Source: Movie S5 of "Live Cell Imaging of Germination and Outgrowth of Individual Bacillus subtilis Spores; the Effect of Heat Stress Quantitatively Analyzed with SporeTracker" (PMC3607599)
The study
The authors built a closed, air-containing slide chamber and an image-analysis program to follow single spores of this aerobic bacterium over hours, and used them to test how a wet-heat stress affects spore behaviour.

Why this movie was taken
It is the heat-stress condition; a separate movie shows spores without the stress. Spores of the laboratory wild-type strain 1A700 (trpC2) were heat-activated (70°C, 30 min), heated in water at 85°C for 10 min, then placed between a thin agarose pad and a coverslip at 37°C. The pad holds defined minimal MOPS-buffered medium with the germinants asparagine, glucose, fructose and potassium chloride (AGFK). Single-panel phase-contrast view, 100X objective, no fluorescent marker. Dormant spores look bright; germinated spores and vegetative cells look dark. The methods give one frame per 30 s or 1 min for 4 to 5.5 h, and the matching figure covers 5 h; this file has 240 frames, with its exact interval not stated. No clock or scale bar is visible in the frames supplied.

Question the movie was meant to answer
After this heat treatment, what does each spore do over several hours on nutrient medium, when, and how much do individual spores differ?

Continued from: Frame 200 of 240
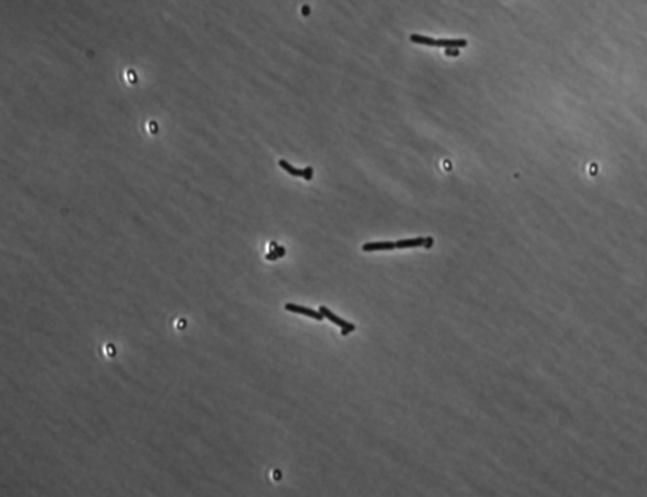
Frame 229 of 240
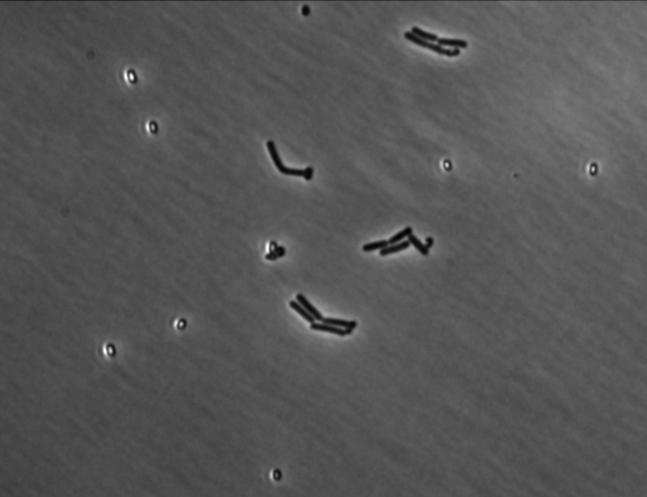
The three faster outgrowers are now making microcolonies, so recovery from the heat extends to repeated growth and division. The leader's two daughters slide alongside each other, then both split: the coat-free one by about frame 215, the coat-bearing one by 224, leaving four cells. The cell level with the cluster separates at its notch by 205 and also reaches four by 229, but here the coat-end daughter splits first. The coat remnant therefore sets no consistent division order. The farthest rod's kink was indeed a division site: its halves part by 205, and one has split again by 229. The daughters' sliding and folding probably reflect elongating cells pushing on sisters confined by the pad, once autolysins have cut their shared wall.

The late outgrower lengthens roughly 1.7-fold and bends more sharply, undivided: it started late but grows well. The latest germinated spore remains a compact oval over fifty frames after its drop, still within the earlier germinators' range. Seven isolated spores and one cluster member stay refractile; the cluster's dark members still show no growth, making death or severe injury increasingly likely.

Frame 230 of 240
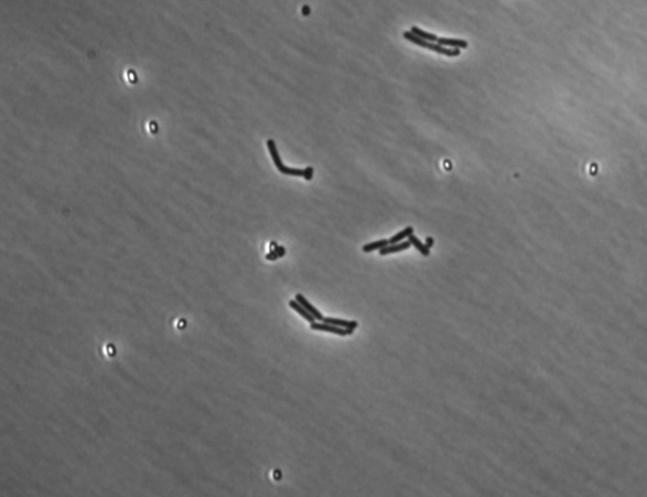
The spores and growing cells did not visibly change state over this single frame step. No new septum has split: the leader's line and that of the cell level with the cluster remain at four cells each, the farthest line at three, and the bent late outgrower is still undivided. Any lengthening is within frame-to-frame variation, as expected when a doubling takes roughly 35 frames.

Seven isolated spores and the cluster's upper member keep refractile cores; the lighter background is field-wide, not core hydration. Growing cells shed peptidoglycan fragments that were proposed to wake dormant spores through the kinase PrkC, but a later study found essentially no germination of *B. subtilis* spores in response to such fragments (PMC12288470). No spore has committed since the first division near frame 198, so these small microcolonies give no sign of waking their neighbours. That fits the later study, although any signal may also be too dilute at this distance.

The latest germinated spore and the cluster's dark members still show no outgrowth.

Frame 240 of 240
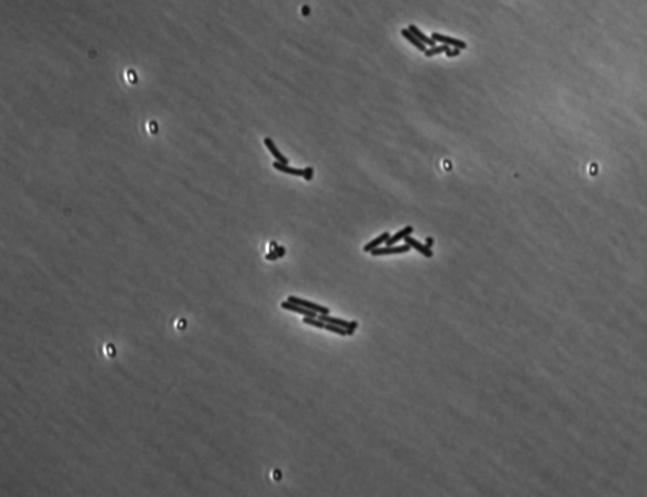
All four spores that grew out have now divided, so each heat-treated spore that resumed growth also regained a working division machinery. The late outgrower notches at its bend by frame 237, and by 240 its two daughters have parted and slid past each other. The farthest line's undivided long cell splits by about 235, making four cells. In the leader's line the cell lying beside the coat-bearing one gains a gap from about 235, probably a fifth cell. That line's pair away from the coat also swings into line with its sisters within a single frame step, 233 to 234, too fast for growth alone; probably elongation built up strain at the end contacts, which then slipped.

The final outcome is very uneven. Of fifteen spores, eight remain refractile, three are dark without outgrowth, and four form microcolonies. The long, variable waits lie before commitment and again before outgrowth, while division follows readily. In the study's movie of unheated spores, about 18 of 22 bright spores commit by about frame 66 and four never do, so slow response occurs without this heat treatment but is commoner with it. The eight may therefore be viable but slow, or heat-damaged; the most recent germinator may simply need longer.

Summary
*Bacillus subtilis* spores stay dormant by keeping a dry core packed with Ca-DPA. Nutrient receptors can trigger Ca-DPA release, then cortex breakdown and core hydration, seen here as loss of phase brightness. The cell must then restart synthesis, leave its coat, elongate and divide. The interval is unstated; one frame would be about 75 seconds over five hours, or 60 seconds over four.

Of fifteen heated spores, one was already dark at frame 1. Four isolated spores began to germinate between about frames 28 and 43 (roughly 0.5–1 h), a cluster member at 107–112 and another isolated spore at about 175. The four early germinators began to grow out at different times between about frames 102 and 141 (roughly 2–3 h). Once growing, the two leaders doubled in length in roughly 35 frames. Three lines first divided near 195–205, the slowest by 240, and all formed microcolonies of two to about five cells. At frame 240, eight spores remained refractile and three were dark without outgrowth.

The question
The movie answers this well for what each spore did and how much they differed: eight of fifteen stayed dormant throughout, three were dark but never grew, and four completed germination, outgrowth and division. Frames 28–46, 107–112 and 175–179 show the staggered germination, 102–141 the start of outgrowth, and 192–240 the division. Germination times spanned about 145 frames among the spores seen to commit, and outgrowth lagged germination by a further 70–100 frames.

The study's movie of unheated spores helps with heat's share, if the intervals match. There about 18 of 22 bright spores germinate, from about frame 5 to 66, against six of fourteen here, from about frame 28 to 175. Most followed unheated cores darken in two to four frames, while the first heated pair took about eight and two others slowed at grey. Unheated cells first divide near frame 92, about a hundred frames earlier. So heat probably lowers and delays commitment and may slow core hydration, but each condition is one small field. Neither movie reveals whether the dormant or dark spores are alive, and absolute times depend on the unstated interval.

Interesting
1. *Growth looks nearly normal after a long delay.* The leaders' length doubling, about 33–37 frames, is close to the 31–35 frames of unheated outgrowers if the intervals match. The lag from germination to outgrowth, 70–100 frames, partly overlaps the unheated one: there an early germinator grew out after about 45 frames and a later one after about 85. Heat may therefore act mainly before commitment and on restart. Confidence is moderate, with four cells. Test: compare lag and growth rate in many spores of both kinds, using a reporter of early protein synthesis.

2. *Growing cells do not wake a near neighbour.* One dormant spore lies among three microcolonies, yet is still refractile at 240. Unheated spores do the same: two stay bright even when engulfed by a colony, so distance or heat injury need not explain it. This fits a report that peptidoglycan fragments do not trigger *B. subtilis* spores (PMC12288470), against earlier work on the kinase PrkC. The lack of response is clear, its cause uncertain. Test: add Ca-DPA or dodecylamine, which bypass nutrient receptors, and purified muropeptides with *prkC* mutants as controls.

3. *Coat remnants often stay on one pole.* In three outgrowers (141–240) one end stays capped while the other advances; the fourth slides past its coat near 192–198. The coat may anchor the cell and direct its folding, without setting division order. The anchoring is fairly clear, its mechanical role a guess. Test: label coat and new wall, and compare coat mutants.

